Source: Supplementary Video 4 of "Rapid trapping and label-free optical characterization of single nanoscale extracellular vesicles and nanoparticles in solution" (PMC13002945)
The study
The authors build a microfluidic chip with a 15 nm gold film patterned with an array of holes (15 µm diameter, 18 µm period). An a.c. voltage applied across the chip drives fluid flows near the film. They use it to study single nanoparticles and extracellular vesicles (EVs) in solution.

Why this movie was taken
It is the EV experiment; other movies use polystyrene beads or supermeres. Purified, unlabelled EVs of mixed sizes are in the fluid; their cell source is not given in the main text. A 520 nm laser shines through the film, and light scattered by a particle interferes with the transmitted light, so grey levels report interferometric contrast, not fluorescence. Each frame is normalised by the average frame to remove background. The large circles are the holes; gold lies between them. The a.c. field is applied for part of the movie and turned off for part; switching times are not given. Single panel, no printed clock or scale bar; frame interval not stated.

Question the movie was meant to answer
Can single EVs be seen without labels, and how do their position and motion depend on the applied field?

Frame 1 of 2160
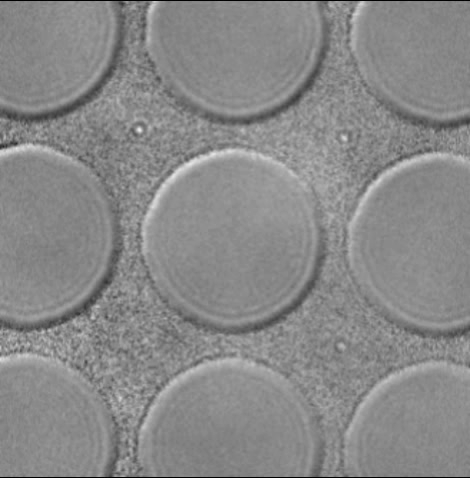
The particles here are extracellular vesicles, cell-derived membrane sacs enclosing an aqueous lumen with proteins and often RNA. Purified from their source cells, they have no motor of their own, so Brownian motion, fluid drag and electrical forces set their movement. Their lipid, protein and cargo differ slightly in refractive index from the medium, so each scatters a little light. That scattering rises steeply with size, which lets interference reveal a vesicle without a label. In comparable devices, an a.c. field acts on ions near a patterned conductor and drives electro-osmotic flow, which can carry particles toward stagnation zones where opposing streams meet. The experiment tests whether vesicles stay at such sites only while the field is applied.

Three vesicles are probably already held: compact bright spots with dark rings lie near the centres of three gold regions, each roughly equidistant from four holes, while the fourth complete region has no clear one. This ordered placement suggests converging flow with the field on, but one frame cannot show flow or confinement. Adhesion is less likely, since average-frame normalisation would suppress a permanently stationary particle. The spot at upper left is strongest, perhaps a larger vesicle, although height above the film and composition also alter contrast.

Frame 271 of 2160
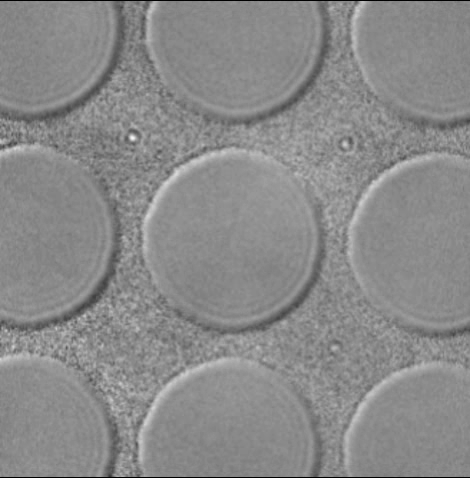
The three vesicles are mobile but confined, which supports a fluid trap with the field still on. Each shifts by roughly a micrometre or less around the middle of its own gold region, in changing directions, and none crosses to a neighbouring site. These reversals fit Brownian kicks opposed by a restoring force, probably drag from flow converging along the film. They also make firm adhesion unlikely, although a loose tether remains possible. At ordinary video rates, a free vesicle about 100 nm across would be expected to wander more than ten micrometres over this many frames, but the frame interval is unknown.

The vesicle at upper left stays the most strongly scattering throughout, consistent with larger size or denser cargo. The lower-right vesicle fades almost into the background early on, then is visible again near the same place. It probably moved in height, changing the interference phase, although replacement by another vesicle cannot be excluded. The fourth region still holds no detectable vesicle; one too small to rise above the background would go unseen.

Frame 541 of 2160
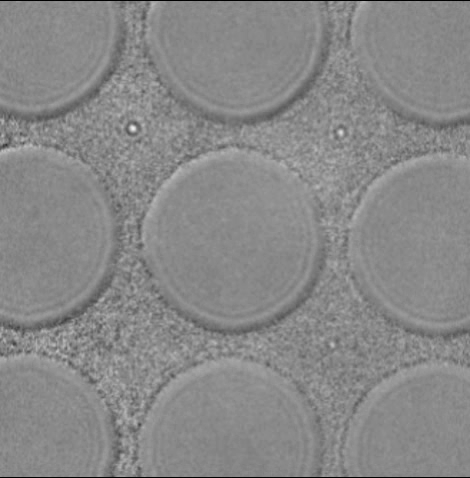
The vesicles remain trapped, each held over its own gold region, so the field is probably still on. The strongest scatterer moves about 1 µm toward the neighbouring hole row early on, then returns. The upper-right vesicle barely moves during that excursion, so the displacement is not a shared chip shift and fits Brownian motion in a separate trap. After twice the observation time, none has spread further from its site, as expected if inward drag balances diffusion; free diffusion would keep widening the spread.

The upper-right vesicle dims and recovers, and the lower-right one is briefly indistinguishable from background before reappearing near the same place. Small height changes probably cause the dimming. Whenever the vesicles are clearly detected, however, their cores stay bright and do not turn dark, so each is probably held within a narrow range of heights as well. In a related nanohole device, attraction between a vesicle's charge layer and its image in the conductor was proposed to hold it near the surface [PMC10412615]. The fourth region still shows no clear vesicle.

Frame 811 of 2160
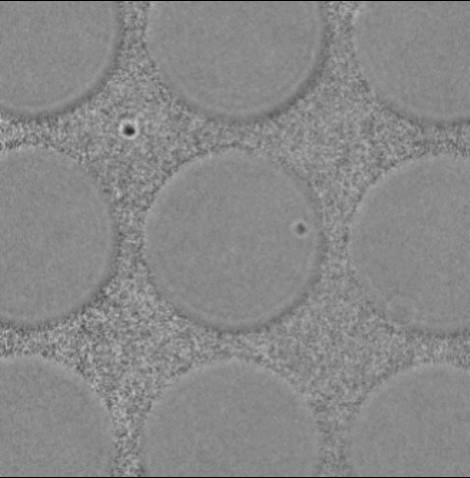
The vesicles have lost their confinement and now wander like free Brownian particles, so the a.c. field was probably switched off roughly 25 to 50 frames after the previous frame, when all three change almost together. Without converging flow, nothing opposes diffusion. The upper-right vesicle drifts down between the holes, with its signal briefly lost on the way, then enters the central hole, about 9 µm from its trap. The lower-right vesicle leaves later: it stays within about 2 µm for some 100 frames, then crosses quickly to the right-hand hole's rim and spreads into faint rings, probably far out of focus. Their different paths argue against bulk drift, and leaving the gold argues against tethering.

The strongest scatterer strays about 2 µm and returns near its starting site, spreading less than the other two. That fits slower diffusion, of a larger vesicle or one close to the film, or chance.

The bright cores give way to dark ones soon after release, the lower-right vesicle changing first, and later to wide rings, because changing height alters interference phase and focus. This broader range suggests that the field had limited vertical motion too.

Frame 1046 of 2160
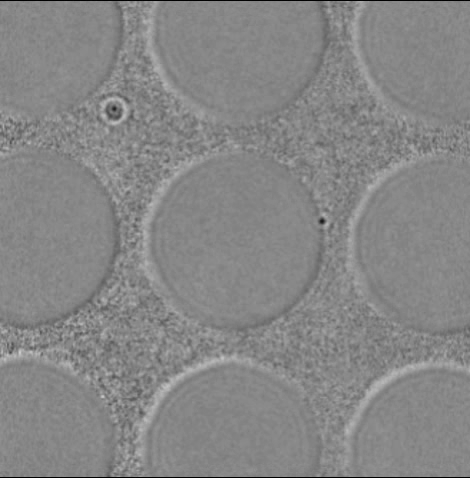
The vesicles are still diffusing without confinement, so the field is probably still off. The strongest scatterer wanders more than 5 µm from its former trap, to the rim of the neighbouring hole, then comes partway back. Meanwhile the vesicle over the central hole lingers there, then moves to the hole's rim. Their unrelated paths fit independent Brownian motion, and neither settles at a gold centre as converging flow would require. The strongest vesicle now spreads about as fast as the other, although it was slower just after release. Larger size alone cannot explain that change; chance, or extra drag while it was close to the film, could.

Both vesicles also roam vertically. The strongest almost fades out of detection, then reappears with widening rings, while the smaller signal vanishes briefly, returns, and turns from bright to dark near the rim. Continuity across these gaps is inferred. The rim vesicle has not stayed long enough to suggest adhesion. The faint ring over the right-hand hole is gone, so that vesicle has probably diffused beyond detectable depth.

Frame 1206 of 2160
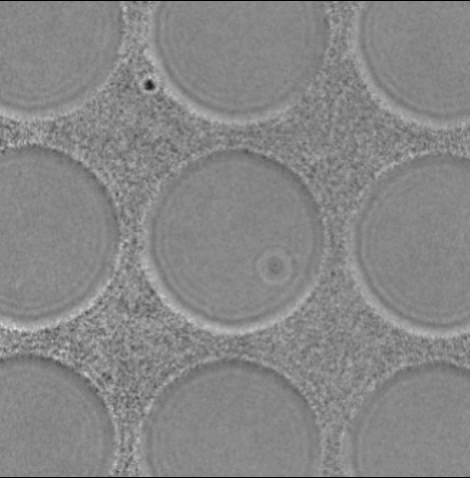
The vesicles are still diffusing freely, so the field is probably still off. The smaller vesicle leaves the rim of the central hole and wanders about 5 to 6 µm into the opening, so its time at the edge was a passing approach rather than adhesion, provided it is the same particle after a brief loss of signal. The strongest scatterer moves into the gold neck between the two upper holes, turns back and forth there, and ends near a hole rim, about 4 to 5 µm from its former trap. The two end up displaced in nearly opposite directions with frequent reversals, which argues against a shared residual flow and fits independent thermal kicks.

Height keeps fluctuating too: the strongest vesicle alternates between a compact dark spot and rings, while the smaller one ends with broad, faint rings, probably farther from focus. No vesicle gathers at the other gold centres, so without the field these sites appear to have no detectable attraction of their own.

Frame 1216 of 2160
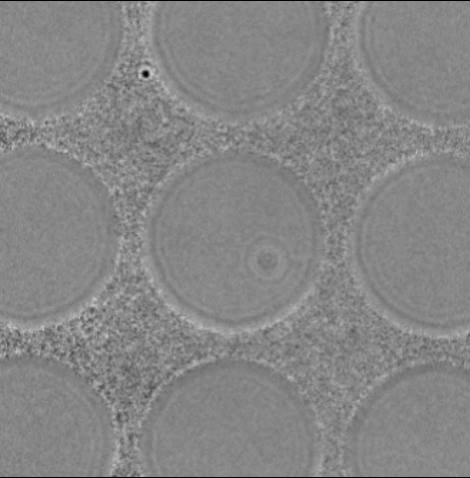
Little changes over these ten frames, and the vesicles still appear to diffuse without confinement, with the field probably off. The strongest scatterer moves a little under 1 µm farther into the narrow gold neck, away from its former trap and now about 5 µm from it; restored inward flow should have carried it the other way. The smaller vesicle moves slightly less, toward the middle of the central hole. Both steps point in roughly the same direction, so a brief shared drift is possible, but two short thermal walks can align by chance, and their earlier paths were unrelated.

Their optical signatures diverge: the strongest vesicle first broadens, then becomes a compact dark spot with a bright ring, while the smaller one's rings widen. They are probably changing height independently, with the first returning toward focus and the second moving farther from it. Chip jitter, visible as switching hole-edge shading, makes smaller lateral steps unreliable.

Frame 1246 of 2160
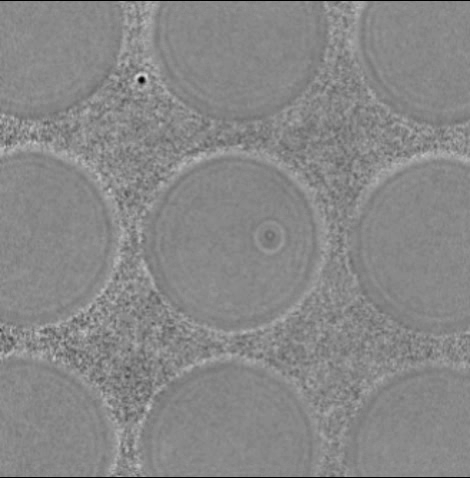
Both vesicles are still diffusing without confinement, so the field is probably still off. The strongest scatterer moves about 1 µm out of the gold neck toward its former trap, then turns back and sideways, ending still about 5 µm from the trap. Converging flow should have kept drawing it inward, so the brief approach looks like a thermal excursion. Meanwhile the smaller vesicle travels about 2 µm across the central hole in the opposite net direction, mostly in one sustained run before it slows. The shared drift I raised as possible in the last note therefore did not persist.

The longer displacement fits the smaller vesicle's lower drag, but one short interval cannot separate that from chance. Its broad rings tighten around a clearer core, so it is probably moving back toward focus. The strongest stays mostly compact and dark, suggesting little net change in height.

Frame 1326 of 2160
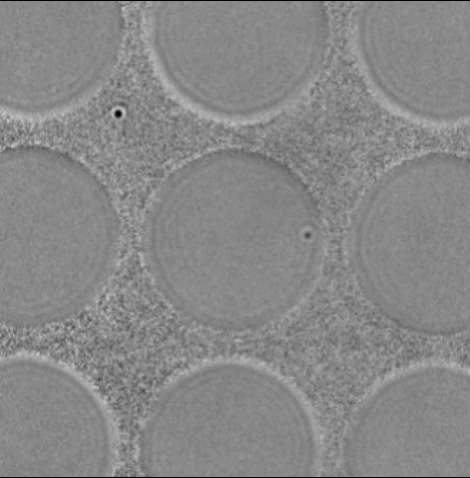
Both vesicles move nearer to gold, but neither settles at a gold centre, so free diffusion with the field off remains likelier than renewed trapping. The strongest scatterer first lingers in the neck, then runs about 4 µm back toward its former trap. It stops roughly 2 to 3 µm short and wanders there in short, reversing steps, whereas sustained converging flow should have drawn it on to the centre.

The smaller vesicle makes its longest step at about the same time, in a different lateral direction, then meanders to about 1 µm inside the central hole's rim, some 3 µm from where it began. A brief or weak return of flow could produce two such approaches, but so could chance; continued inward motion would separate them.

The smaller vesicle's rings shrink to a compact dark spot, so it has probably moved vertically toward the focal plane, continuing the earlier trend. The strongest stays compact and dark, with little apparent height change.

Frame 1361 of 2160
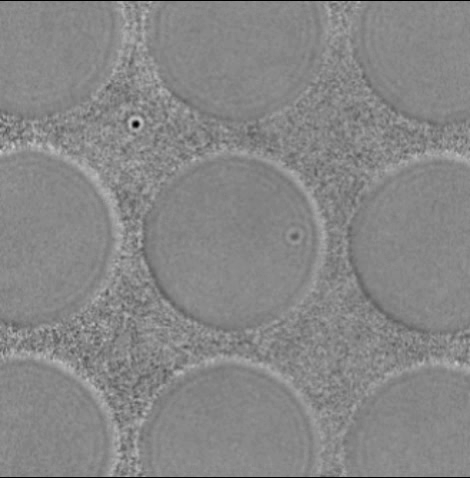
The evidence on renewed trapping is now mixed: the strongest vesicle keeps approaching its former trap, but the smaller one retreats from the gold, so free diffusion still explains both without a returning field. The strongest travels nearly 2 µm, mostly in one direction, and ends about 1 µm from the middle of its gold region. That is the continued inward motion a restored flow would produce, but a short random walk can do the same.

The smaller vesicle backs about 1 µm away from the rim early on, then jitters in place inside the central hole. Flow converging along the film should have carried it toward gold, although drag on it could be weaker or reversed at another height. Whether the strongest vesicle now stays at the centre is the better test.

The strongest almost vanishes early, then regains a compact dark core, while the smaller ends fainter with a broader ring. Their heights are probably still fluctuating independently, so vertical confinement has not clearly returned.

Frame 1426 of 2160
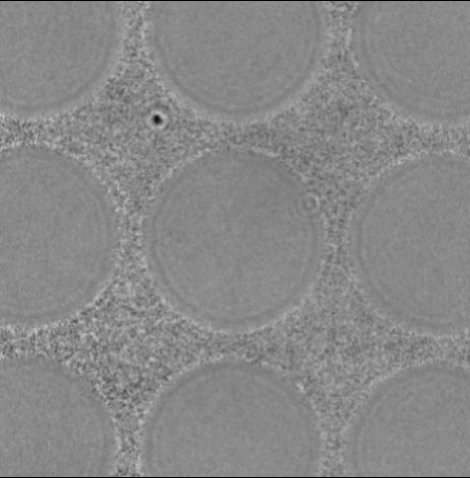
The field is probably still off, because the strongest vesicle fails the test set in the last note. It comes within about half a micrometre of its gold centre for some ten frames, then moves away toward a hole rim, reaching about 3 µm before turning slightly back. Established converging flow should have held it, so its earlier approach now looks like a chance part of a random walk.

The smaller vesicle does the reverse, travelling about 3 µm through the central hole to its rim, toward the gold where the upper-right vesicle was once held. Its fairly persistent path could hint at weak inflow, but the strongest's departure argues against that. Both drift partly the same way, so a small shared flow remains possible, though they move at different times.

The smaller briefly shows a compact dark core, then fades to a faint ring at the rim, probably leaving focus again; edge contrast may also alter its signal. The strongest stays mostly compact and dark, so their heights still seem independent.

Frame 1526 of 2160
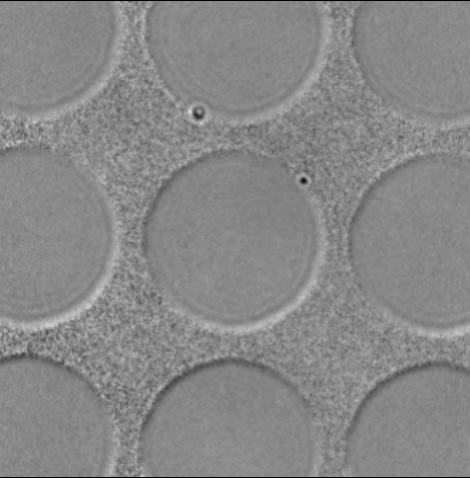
The vesicles still wander without confinement, so the field is probably still off. The strongest scatterer first drifts toward the central hole's rim, then reverses and crosses the gold to the rim of the upper middle hole. It ends nearly 6 µm from its former trap, matching its widest excursion so far, whereas converging flow should have drawn it inward.

The smaller vesicle, if it is the same particle after two losses of signal, moves about 2 µm along the central hole's rim, slightly onto the gold, and then stays within about 1 µm. This brings it nearer the upper-right gold centre, but it stops about 5 µm short, so this is not trapping there. Its pause could be chance, slower diffusion close to the surface, or brief adhesion; renewed wandering would argue against adhesion.

Their heights still change separately: the strongest broadens into rings before partly refocusing, while the smaller sharpens from a faint ring to a compact dark spot, probably returning toward focus.

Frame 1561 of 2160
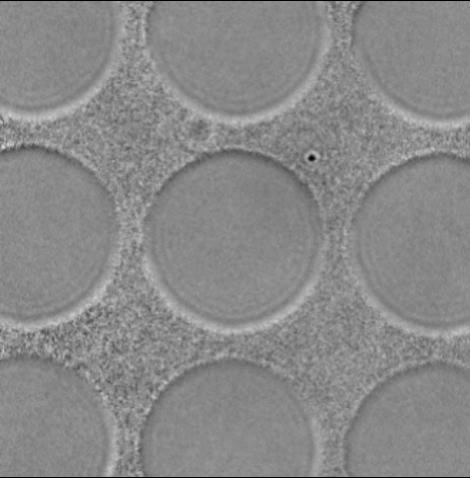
The smaller vesicle's renewed travel weakens the case for adhesion: after hovering briefly at the central hole's rim, it moves about 2 µm across the gold toward the upper-right centre, leaving it about 3 µm short. Its path becomes fairly persistent, as returning inflow would produce, but a short random walk can look the same.

The strongest vesicle gives no matching sign of capture. It moves about 1.5 µm from the upper middle hole's rim into the gold neck above the central hole, yet remains nearly 6 µm from its former trap. The two move in roughly opposite directions, so a shared drift is unlikely, and the field is probably still off.

Vertically they also diverge. The strongest's rings broaden and fade almost into the gold's background, probably as it leaves the focal plane, whereas the smaller loses contrast briefly but regains a compact dark core. Holding the smaller at the gold centre would support renewed trapping better than this approach alone.

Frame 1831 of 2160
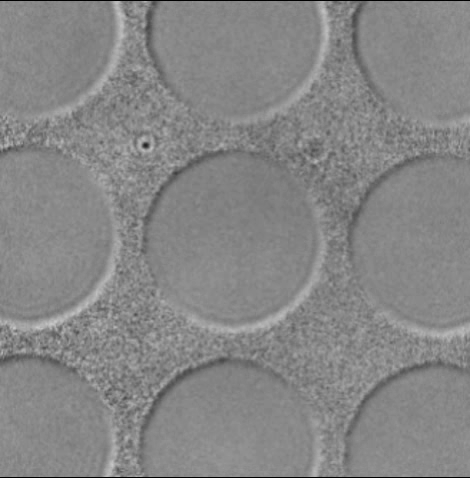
The two vesicles now both sit over gold, but neither is clearly held, so the field is probably still off. The strongest scatterer first moves to the central hole's rim, about 6.5 µm from its former trap and the farthest it has been, and hovers there for roughly 100 frames. It then crosses back in uneven steps and ends within about 1.5 µm of its gold centre. Leaving the rim argues against lasting adhesion. Returning inflow could drive the approach, but it made a similar one earlier and then left.

The smaller vesicle fails the test in the last note. It first retreats about 2.5 µm into the neck, away from the upper-right gold centre, then comes back and hovers 2.5 to 3 µm short. Its continued shifting there argues against firm adhesion.

Their heights still vary independently: the strongest goes from near invisibility through rings to a compact dark core, while the smaller disappears, refocuses, then spreads and fades. Neither recovers the steady bright signal seen while trapped, and no vesicle appears at the other centres. If inflow has returned, it is weak or recent.

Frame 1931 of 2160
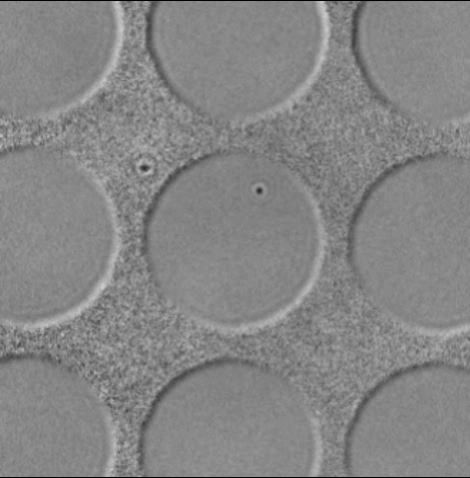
Both vesicles end farther from their nearest gold centres, so free diffusion with the field still off fits best. The smaller vesicle shows this most clearly: it leaves the gold, crosses the rim and runs about 6 µm into the central hole before slowing, ending more than 8 µm from the upper-right centre. Inflow would have carried it the other way, and its departure rules out lasting adhesion.

The strongest scatterer first wanders toward the neck, then turns toward the central hole without passing back through its former trap, and ends about 3 µm from that gold centre, so its last approach was again temporary. The two move in nearly opposite directions early and partly together later, which makes a steady shared drift unlikely.

The strongest switches from a dark core to a small bright one, fades, then turns dark again, probably as its height changes the interference phase and focus. The bright phase resembles its trapped signal but is off-centre and brief. Meanwhile the smaller sharpens into a compact dark spot, probably nearing focus.

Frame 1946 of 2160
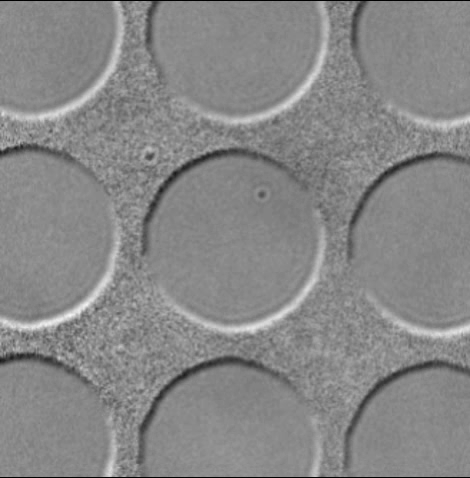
Little changes over these frames, and nothing suggests renewed trapping, so the vesicles are probably still diffusing with the field off. The strongest scatterer moves about 1 µm in two short steps separated by a pause, ending about 2.5 µm from its former trap. That is slightly closer, but no more directed than its earlier, temporary approaches.

The smaller vesicle, after its long run into the central hole, shifts about half a micrometre and partly reverses. This slowdown with a change of direction is what a random walk produces; flow that had swept it inward should have kept carrying it. Chip jitter, evident in the changing hole-edge shading, makes its net step uncertain.

Both vesicles end with weaker contrast. A small shared focus shift could contribute, but the strongest first sharpens while the smaller is already fading, so independent height changes probably account for at least part of it.

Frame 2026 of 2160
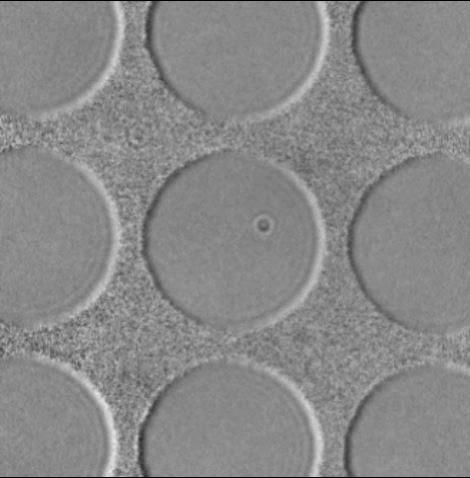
The strongest vesicle is again close to its former trap, as it has been before since release, but nothing yet shows that it is held, so diffusion with the field off remains likelier. It wavers between about 1.5 and 2.5 µm from the gold centre, then makes a last move of about 1 µm that leaves it within roughly half a micrometre. Inflow could do this, but an earlier approach came as close and failed; staying there would be the stronger evidence.

The smaller vesicle does not share the inward motion. It moves about 2 µm across the central hole, then slowly curves back, ending nearly 3 µm from its start and deeper inside the opening, farther from gold.

Vertical confinement has not returned either. The strongest fades almost to background, sharpens into an intense dark spot, turns partly bright, then ends as faint rings, so its height probably fluctuates strongly. The smaller's rings widen and then tighten on a different schedule, which argues against focus drift alone.

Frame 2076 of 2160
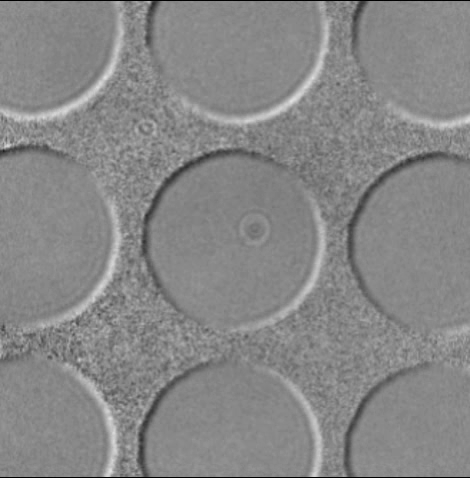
The strongest vesicle lingers around its former trap, so weak or recently restored inflow is now a more serious possibility, though free diffusion still explains it. It moves about 1 µm from the gold centre, comes back almost through it, then overshoots by about 1.5 µm in another direction. Such a return could reflect inward drag, and the excursions reach only slightly farther than the 1.2 µm seen while it was trapped, but one passage through the centre could be chance.

The smaller vesicle gives no support for inflow: it moves about 2 µm across the central hole and returns, ending about 1 µm from its start and still far from gold. The two move in opposite directions partway through, so shared drift cannot explain both paths.

The strongest changes from faint rings to a compact dark spot, then back to rings, while the smaller's rings mostly widen. Their heights are therefore probably still varying independently, without the steady bright signal of the trapped state.

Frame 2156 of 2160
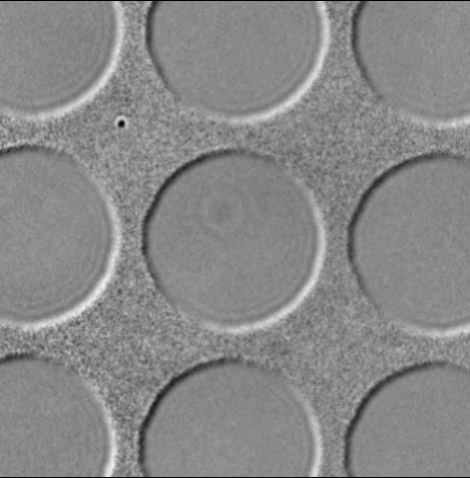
The movie ends without clear recapture, although the strongest vesicle stays closer to its former trap than free diffusion usually allows. It keeps within about 1.5 µm of the gold centre, with a final step of about 2 µm across the site. Over roughly the last 140 frames its spread, about 0.7 µm, is close to the 0.6 µm seen while trapped. Weak inflow could do this. But it made an equally tight stay soon after release, about 1 µm off-centre, while the other vesicles were leaving, so slow diffusion, perhaps close to the film, remains possible.

The smaller vesicle crosses the middle of the central hole, turns back, makes its longest step, then drifts more slowly. It ends about 3 µm from its start and nearly 5 µm inside the rim, with no capture at gold.

The strongest almost vanishes, becomes a compact dark spot, fades, then turns dark again, while the smaller's rings widen and fade. Without the steady bright signal of the trapped state, the field is more likely still off. Overall, ordered, confined vesicles gave way to wandering ones, as expected if field-driven flow, rather than adhesion, had held them.

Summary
Extracellular vesicles are passive membrane sacs, so thermal kicks, fluid drag and electrical forces set their motion. Their lipid, protein and cargo scatter enough light to be seen without a label. From frame 1 to about 560, three vesicles stayed mostly within about 1 µm of the centres of separate gold regions, with steadily bright cores. This fits field-driven flow converging along the film and opposing diffusion, with height also limited. Between about frames 565 and 590 all three lost that signal and began to wander, so the field was probably switched off then. The upper-right vesicle probably entered the central hole, and the lower-right one crossed to a neighbouring hole and was lost. The strongest scatterer strayed up to nearly 7 µm from its trap (around frame 1600), made several temporary returns, and stayed within about 1.5 µm of it over the last 140 frames. The smaller vesicle ended in the central hole. Both kept changing between compact spots and rings, probably as their heights varied. No clear recapture occurred by frame 2156, though the strongest's late, tight stay leaves weak inflow possible.

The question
The movie answers partly. Single label-free particles are clearly visible: bright spots at three gold centres in frame 1, dark spots or rings at frames 1206, 1361 and 1931. Contrast alone does not prove that each is a vesicle. Position and motion fall into two states. While held, the vesicles' spread levels off at about 0.5 to 0.6 µm; after release it keeps growing with time, over gold and holes alike. Release argues against firm adhesion and supports field-dependent flow trapping. A related movie from this study, labelled with the field state, shows the same change: a bright particle near a gold centre at 3 kHz, wandering with dark phases after switch-off. In this movie, however, switching times are not given, flow itself is unseen, and no off-to-on recapture was evident. Few particles and an unknown frame interval also prevent measuring absolute trap stiffness or diffusion coefficients.

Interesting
1. Brightness may mostly report size here. Interference contrast of small particles scales with volume [PMC9119850], so the strongest vesicle's roughly 1.5 times higher contrast would mean only about 15% more diameter. After release it spread about 10% more slowly than the smaller-looking one, within error of that prediction. The dimmest vesicle spread fastest, in a short track. Confidence is low, because height alters contrast, and dense cargo or a co-purified lipoprotein remains possible. Timed tracking of many particles, with membrane dye, tetraspanin antibodies and detergent lysis, would test this.

2. Vesicles left the gold and the hole rims without lasting attachment, even after the strongest hovered about 100 frames at a rim. Their surface charge or protein corona may prevent adhesion, which would help recovery of intact vesicles. Confidence is moderate for these two, low for EVs generally. Repeated on/off cycles at different salt concentrations, before and after surface-protein digestion, would test it.

3. Each occupied site held only one detectable vesicle, and a fourth seemed empty. Low concentration is the simplest explanation. In a related nanohole device, repulsion between field-induced dipoles expelled a second particle above a certain frequency [PMC10412615], but a bead movie from this study shows two beads sharing one site, so single occupancy is not obligatory. Confidence is low, since small vesicles could be missed. Counting occupancy across concentrations and frequencies against random filling, with fluorescent vesicles as a check, would separate these.

